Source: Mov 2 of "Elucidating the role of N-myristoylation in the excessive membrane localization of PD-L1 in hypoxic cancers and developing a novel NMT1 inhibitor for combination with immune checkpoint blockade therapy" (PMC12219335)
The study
The authors work mainly with human oral squamous cell carcinoma cells and ask how the immune checkpoint protein PD-L1 is distributed within tumour cells. They study N-myristoylation, the attachment of a fatty acid to proteins by the enzyme NMT1, and the protein CHP1, which carries an N-terminal myristoylation signal.

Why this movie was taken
It is part of the tests of PCLX-001, an N-myristoyltransferase inhibitor. SCC9 cells were transfected with PD-L1-eGFP (green) and CHP1-mCherry (red), treated with PCLX-001 (given as 1 μmol, probably 1 μmol/L) and filmed by fluorescence microscopy. It is a single merged two-colour view. The printed clock runs from 0 to 360 min; with 73 frames this is about 5 min per frame. Scale bar 10 μm. No untreated cell is shown in the view. The file has no descriptive caption; it was matched by its colours, clock and scale bar.

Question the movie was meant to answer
Do the distributions of PD-L1 and CHP1 in the cell, and their overlap, change over time in the presence of PCLX-001, and if so how?

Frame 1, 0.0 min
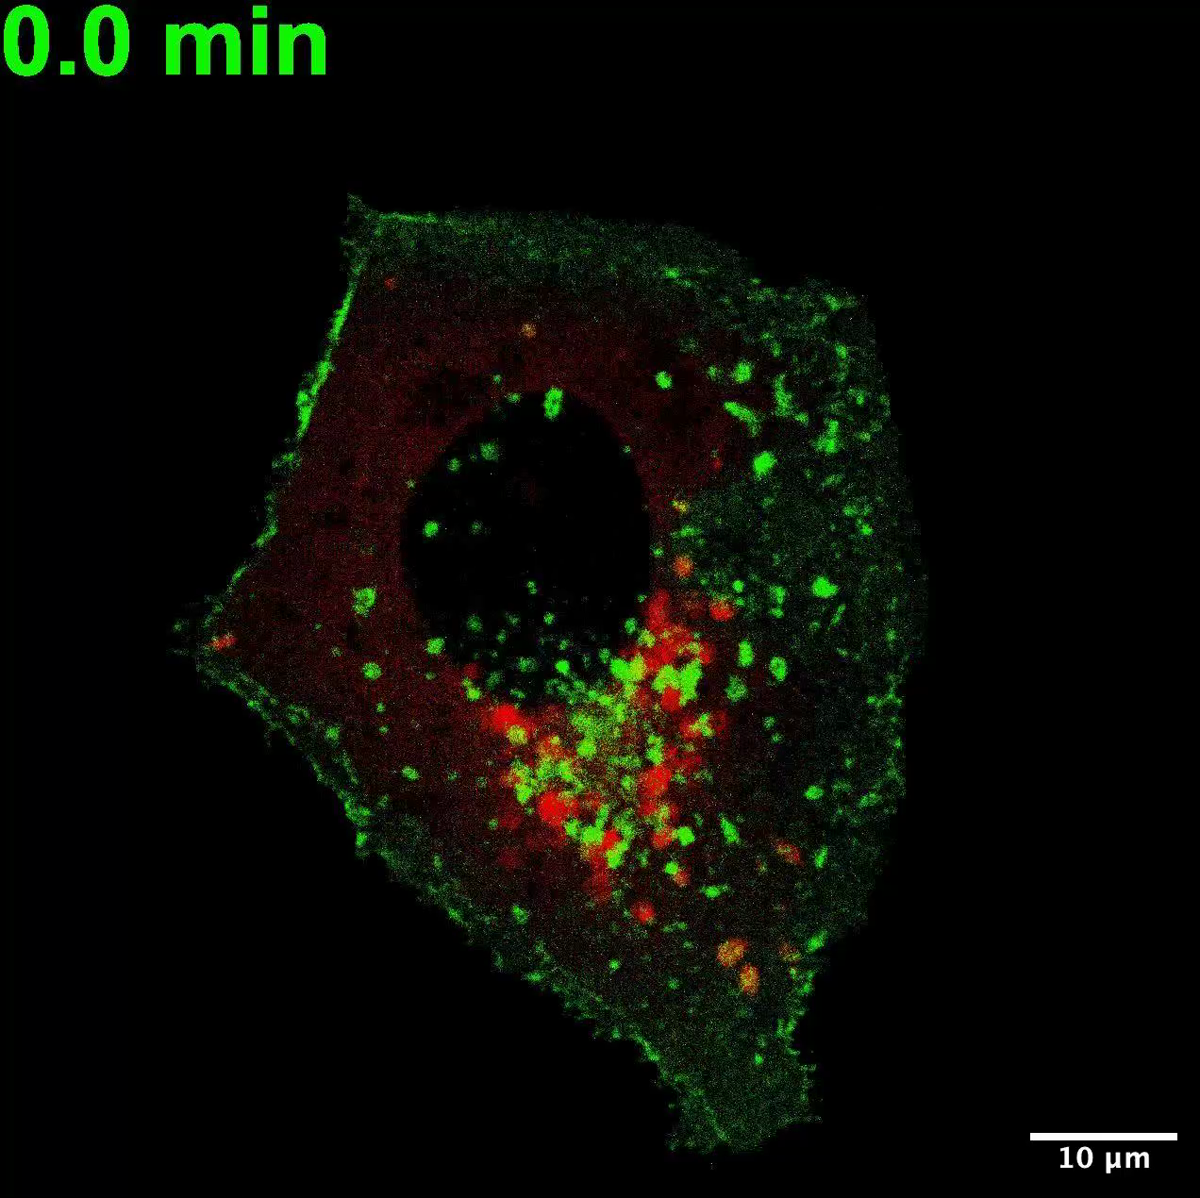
This SCC9 oral carcinoma cell carries PD-L1 along its membrane-traffic routes. In other cells, PD-L1 passes from the ER through the Golgi to the surface, where it can engage PD-1 on T cells; after endocytosis it is recycled or sent to lysosomes. CHP1 is a calcium-binding protein whose N-terminal myristate helps it hold onto membranes and partner proteins. NMT1 normally attaches that lipid during or soon after synthesis, so PCLX-001 should mainly affect newly made CHP1 and act gradually as older protein turns over. PD-L1 itself is a transmembrane protein, so any effect on it would probably be indirect.

At the first time point, PD-L1 occupies both surface and internal pools: it outlines the cell edge, dots the periphery and crowds beside the nucleus, probably in Golgi, endosomes and lysosomes. Puncta over the nucleus are probably vesicles above or below it. CHP1 fills the cytoplasm faintly, is excluded from the nucleus and concentrates in juxtanuclear bodies. The two proteins interleave there, overlapping in roughly a quarter of the CHP1-rich area, and some bodies toward the tapered end clearly carry both. The rest sit side by side, and crowding can superimpose separate vesicles. Acidic lysosomes dim eGFP more than mCherry, so true sharing could also be greater. Time since drug addition is unstated, so this may not be an untreated baseline.

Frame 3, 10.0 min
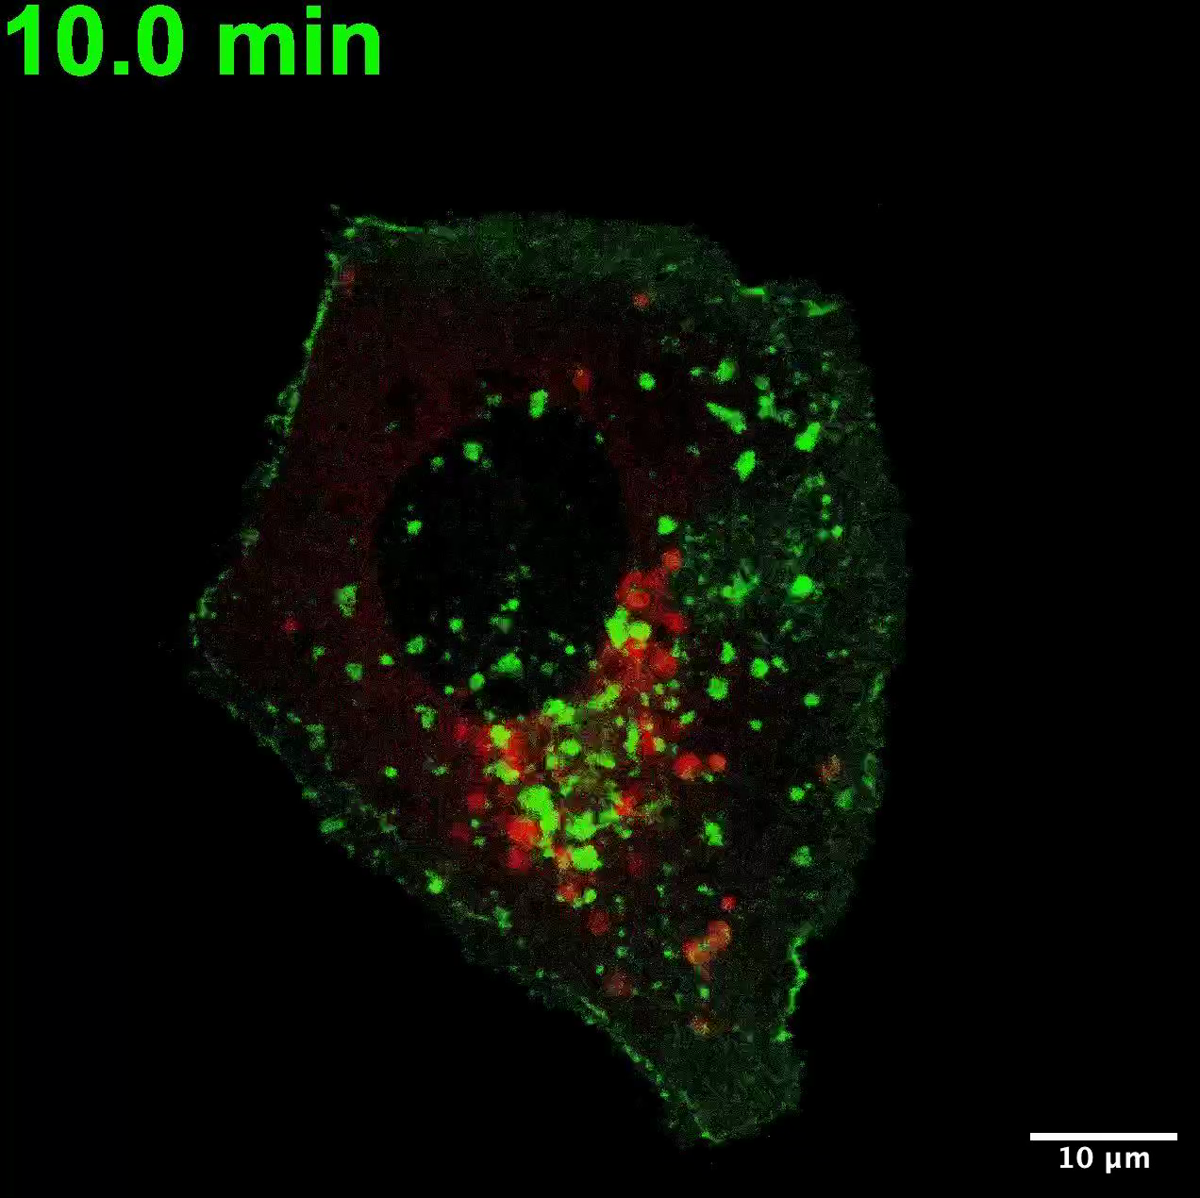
The cell is sorting and moving its vesicles much as before, with no clear redistribution of either protein yet. PD-L1 and CHP1 still crowd beside the nucleus, mostly as interleaved, separate structures, so the two pools are not merging on this timescale. Many larger PD-L1 puncta near the nucleus and in the broad peripheral region keep their relative places, whereas smaller puncta and several CHP1 bodies rearrange within five minutes, probably by motor transport along microtubules. The CHP1 bodies now look more clearly round, favouring vesicles such as late endosomes or lysosomes over protein clumps. Near the tapered end, the mixed structures regroup, first lining up and then clustering again, and still carry some PD-L1.

Diffuse CHP1 looks fainter and the outer margin has fewer fine PD-L1 puncta, but bleaching or a small focus change could explain both. Ten minutes is also short for unmyristoylated CHP1 to replace the older protein.

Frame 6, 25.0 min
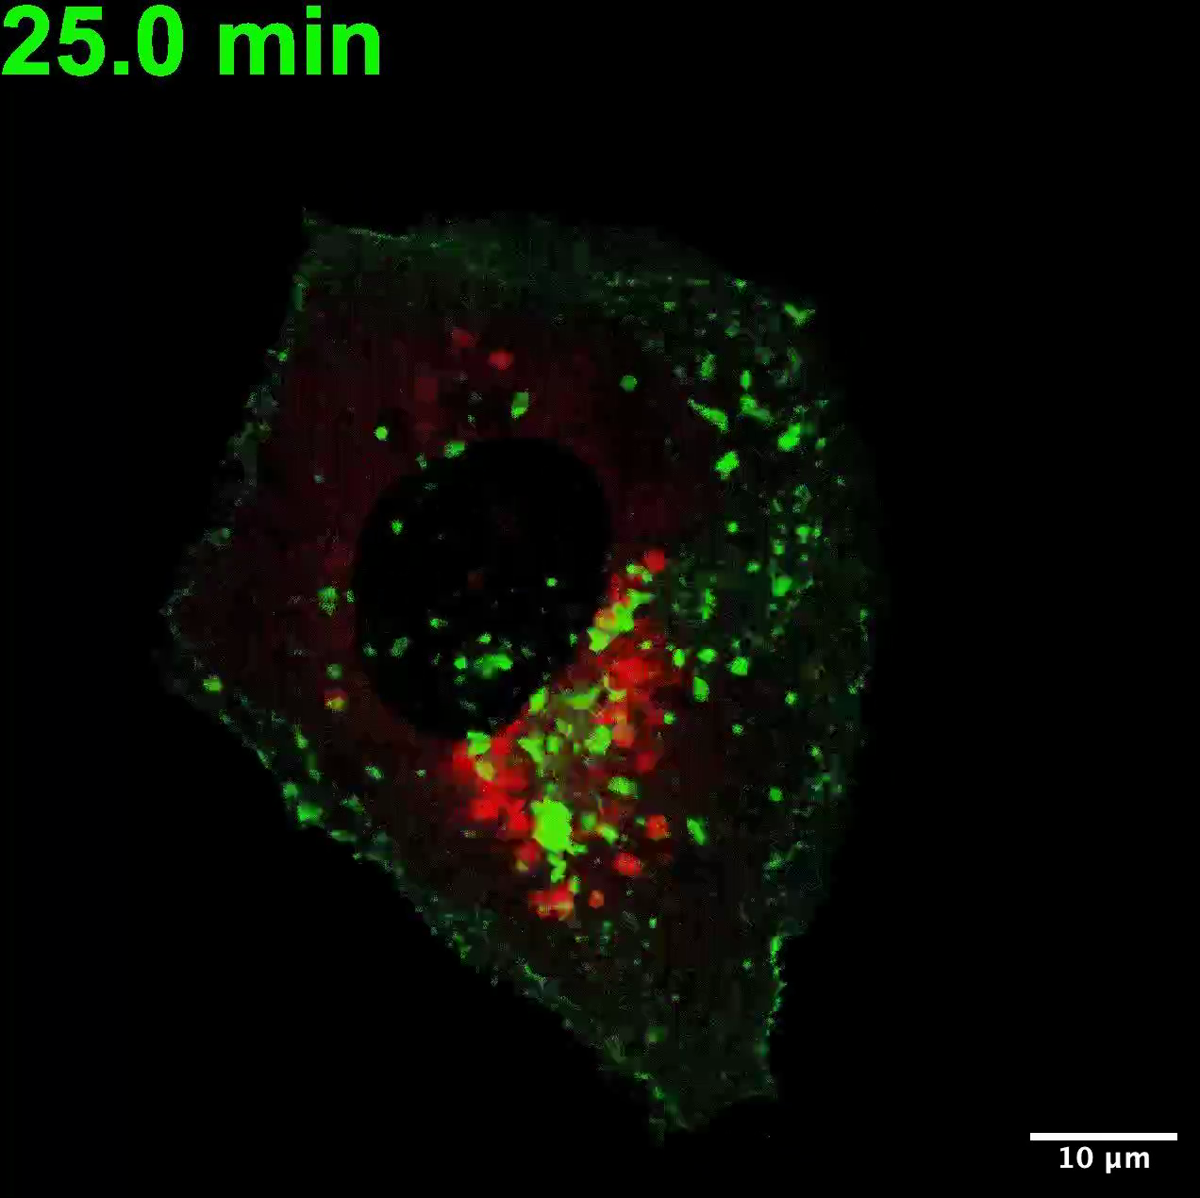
The cell is gathering CHP1-bearing vesicles toward its nucleus while keeping most PD-L1 in separate carriers. The mixed bodies once near the tapered end lie nearer the nucleus at 15 and 20 min, and that end is almost empty of CHP1 by 25 min. This probably reflects dynein-driven transport along microtubules toward the cell centre, although five-minute sampling cannot prove each body's identity. The nucleus itself also shifts about 2 µm toward the tapered end while the PD-L1-rich core holds its place, so part of the narrowing gap is nuclear movement. CHP1 vesicles flank that core, an arrangement that fits Golgi or recycling endosomes surrounded by late endosomes or lysosomes. Neighbouring PD-L1 structures have drawn into one large cluster beside the core, by tight clustering or fusion. Stray CHP1 bodies still occur on the nucleus's far side, so the gathering is incomplete.

The continuous PD-L1 outline along one edge has become broken and punctate only at 25 min; endocytosis or a focus shift could explain it. Diffuse CHP1 was brighter again at 15 min, so its earlier dimming was probably focus rather than bleaching or loss. None of this can yet be assigned to PCLX-001.

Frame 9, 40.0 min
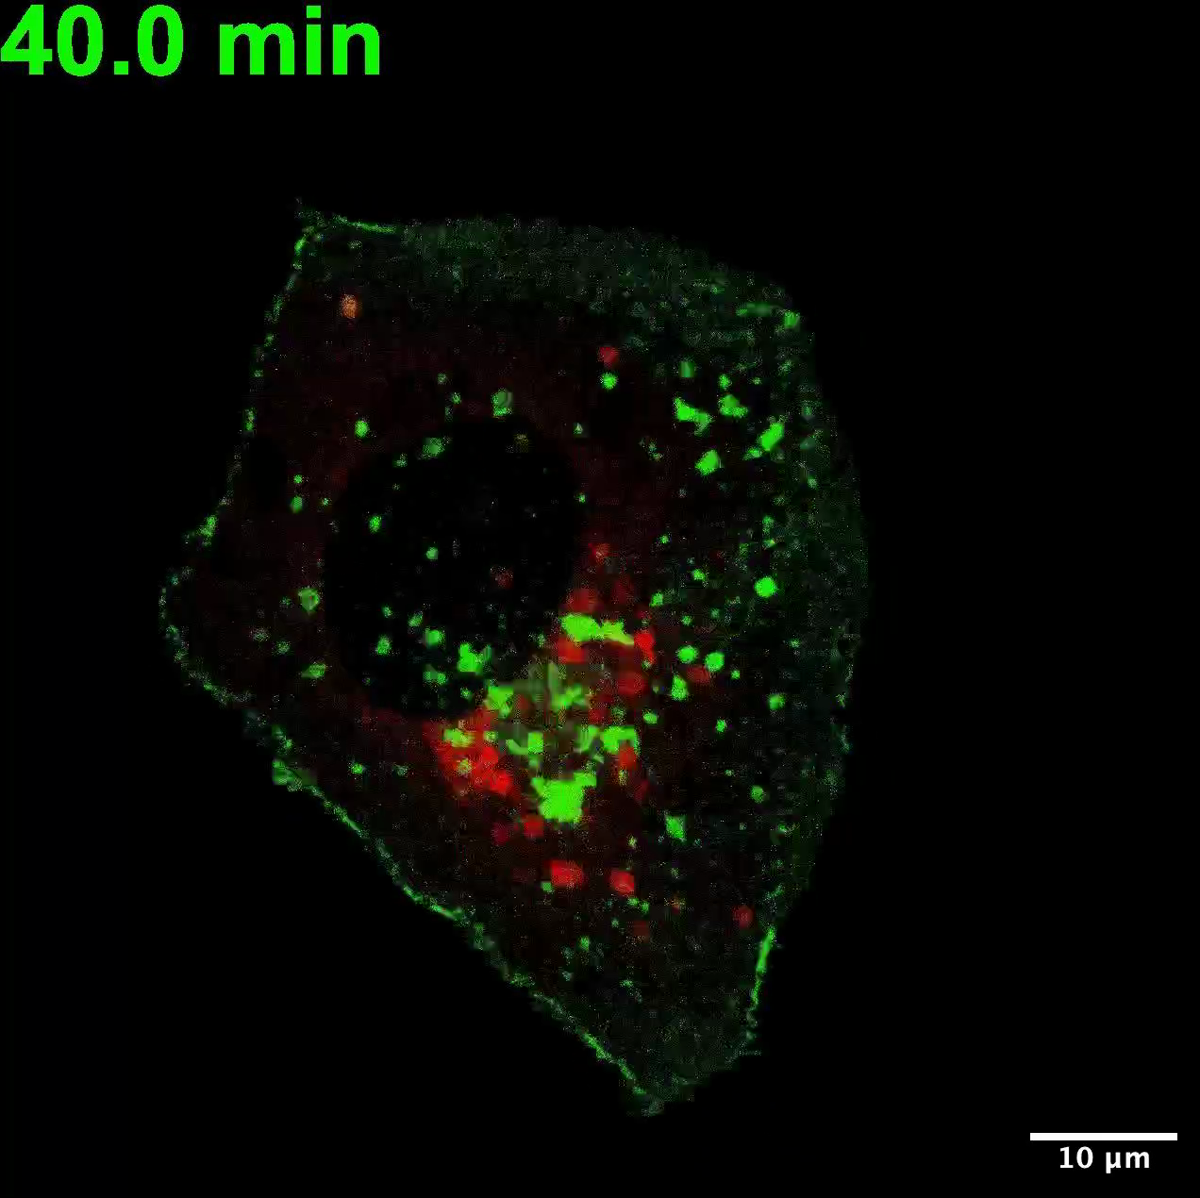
The cell begins to draw its nucleus and central membranes away from the tapered end, which retracts by about 1.5 µm. Nucleus and PD-L1 core shift by a similar 1.5-2 µm while peripheral PD-L1 vesicles hold their places, so this is probably contraction of the cell body rather than separate vesicle runs.

PD-L1 remains at the surface: by 35-40 min it again draws a thin, nearly continuous line along the edges bordering the tapered end, so the broken outline at 25 min was probably a focus change rather than lasting endocytic loss. The fainter diffuse CHP1 at 40 min may have the same cause.

The PD-L1-rich core stays flanked by CHP1 vesicles. Its large cluster broadens at 30-35 min as neighbouring structures crowd against it, then persists, which fits tethered or partly fused endosomes better than a chance passing.

CHP1 vesicles also appear away from the core, including one near the cell edge toward the tapered end and one on the nucleus's far side that seems to hold some PD-L1. The gathering I described earlier is therefore not one-way; two-way microtubule transport is more likely. The area carrying both proteins has shrunk since the start, as the two pools sort apart, but nothing ties this to PCLX-001.

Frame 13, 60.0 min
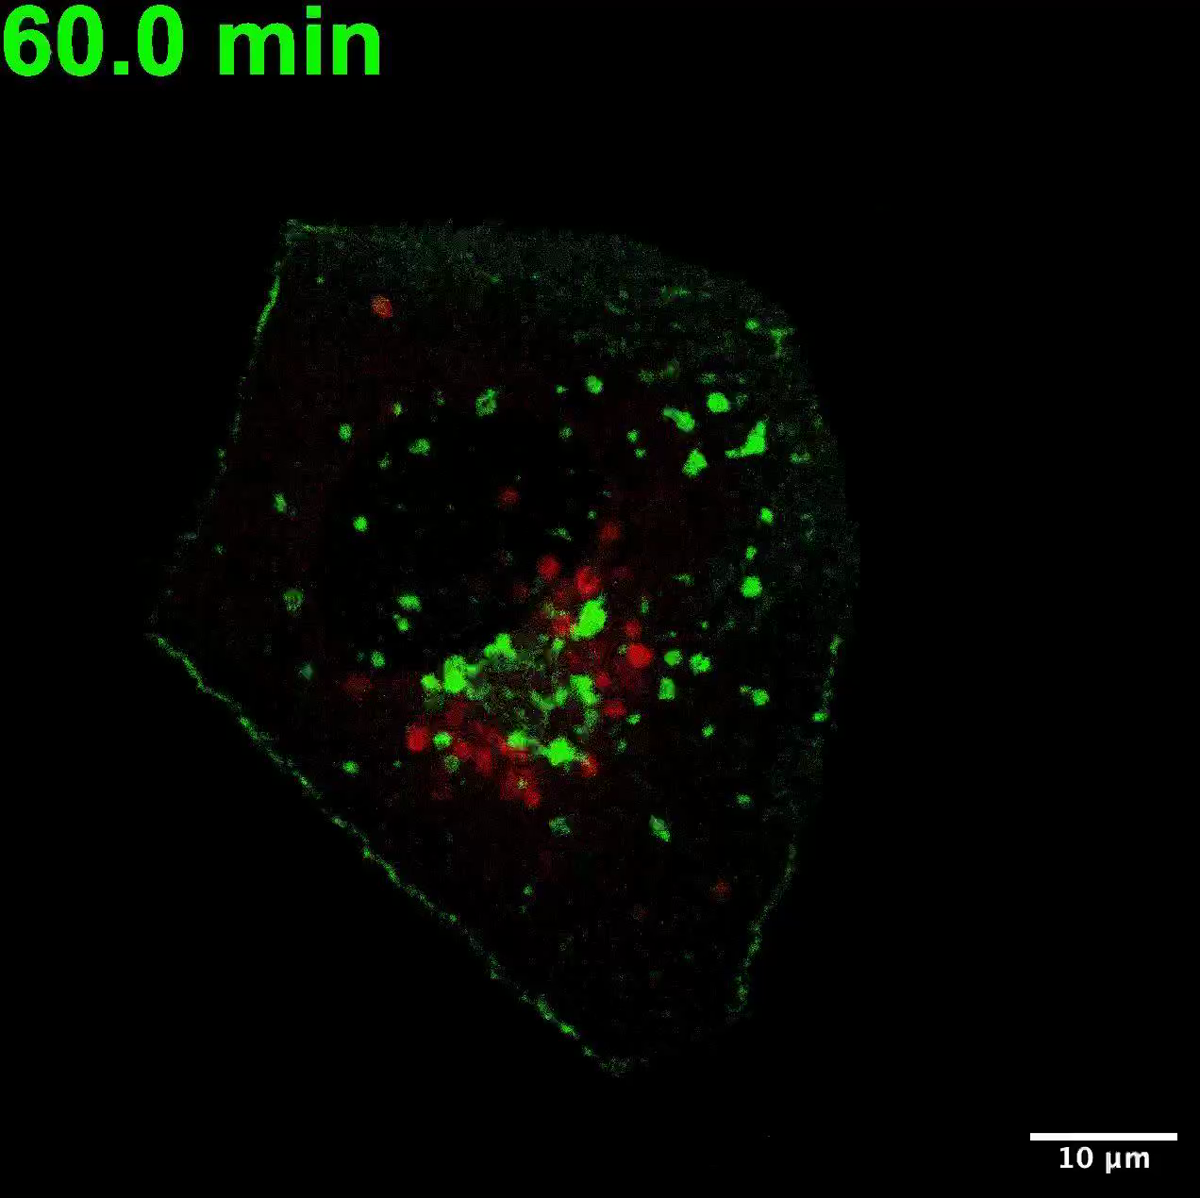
The cell is drawing its nucleus and central endomembranes away from the tapered end while it sorts PD-L1 and CHP1 further apart. The tapered end retracts by about 3 µm, the nucleus and the PD-L1 core move about 2 µm in the same direction, and the nucleus turns from an upright oval to a broader one. Actomyosin contraction or lost adhesion at that end would explain all of this; ordinary motility is enough.

By 60 min, PD-L1 forms a faint, mesh-like core edged by brighter clusters, with CHP1 vesicles mostly outside it. This fits Golgi or recycling membranes surrounded by late endosomes or lysosomes, though neither label identifies the compartment. CHP1 bodies that lay toward the tapered end have left by 50 min, and others appear beside the nucleus at 55 min, consistent with continuing two-way transport. Mixed structures at the core's edge at 50-55 min are less evident at 60 min.

The large PD-L1 cluster changes shape and shrinks, favouring loosely tethered endosomes over stable fusion. Some PD-L1 vesicles appear ring-shaped, as expected for a transmembrane protein in their limiting membrane.

Diffuse CHP1 and fine PD-L1 signal dim together by 60 min, so focus, illumination or bleaching remains likelier than a PCLX-001 effect, and part of the fall in overlap could be dimming.

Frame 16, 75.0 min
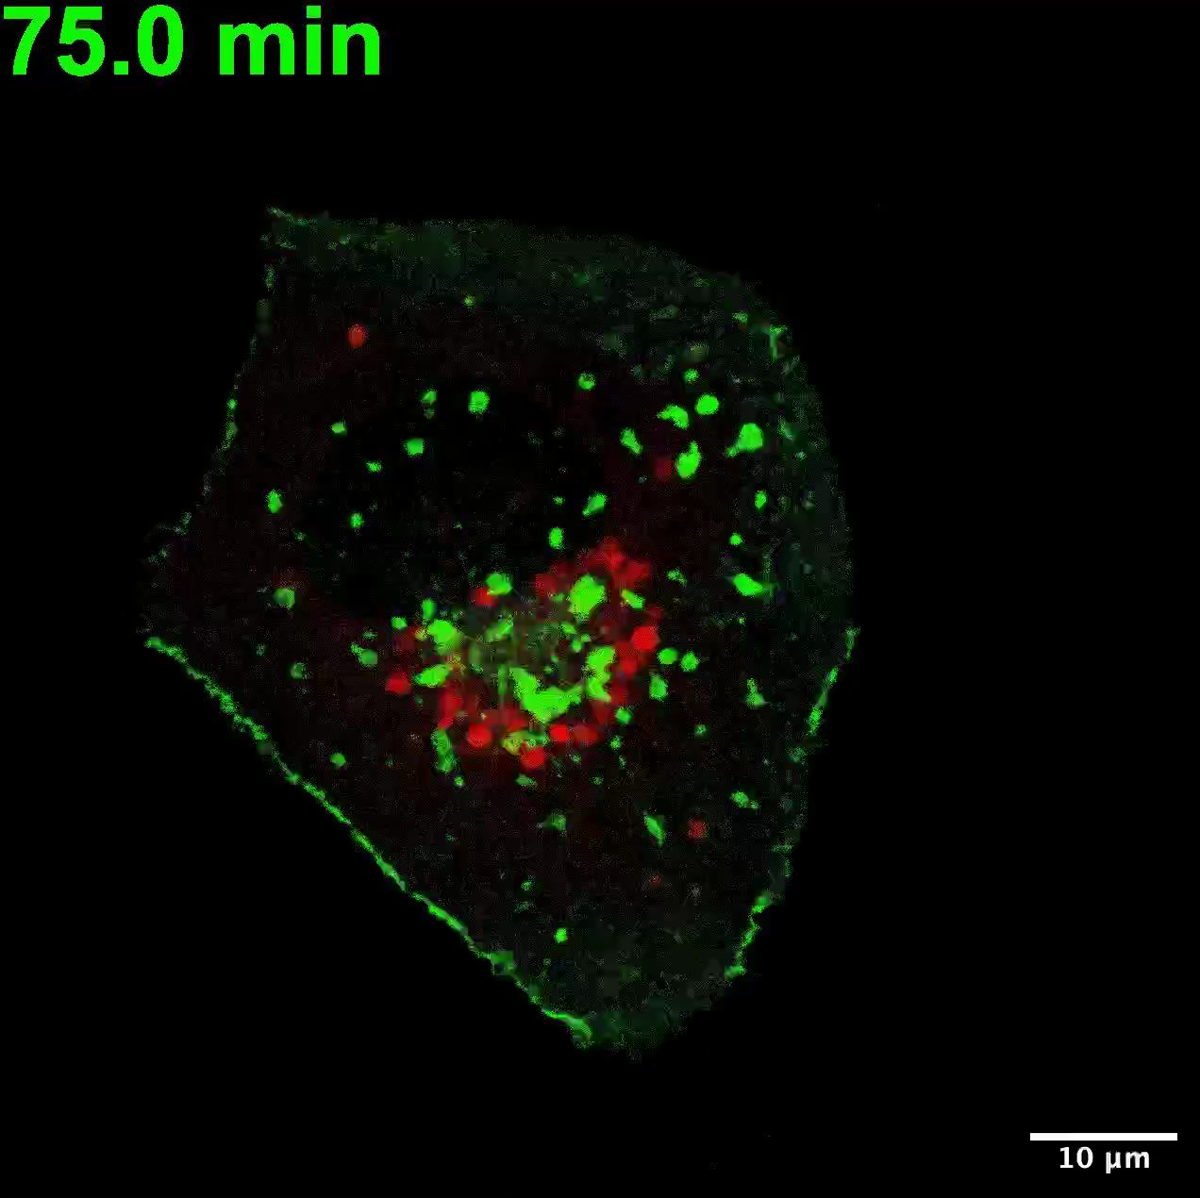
The cell keeps shifting its nucleus and central vesicles away from the retracting tapered end, while CHP1 closes around the PD-L1 core. By 75 min CHP1 vesicles form an almost complete collar around that core. The collar's edge lies nearer the far side of the cell because nucleus and core have moved together by about 1.5-2 µm, with the nucleus now broad and flat. Peripheral PD-L1 carriers barely move, so the centre of the cell is being repositioned; contraction of the taper or a pull on the microtubule centre could do this. Within the core, PD-L1 clusters that were separate at 70 min join into a broad patch, by crowding or fusion; the brighter image may hide gaps. Only a few structures at the core's edge carry both proteins.

The lone CHP1 body beyond the nucleus travels about 2 µm by 65 min, then nearly stops, as expected of stop-and-go transport.

Both proteins dim sharply at 65-70 min and recover by 75 min, including surface PD-L1. I earlier allowed for bleaching, but this reversal favours focus or illumination over protein loss. The tapered end also becomes blunter, and no change can yet be pinned on PCLX-001.

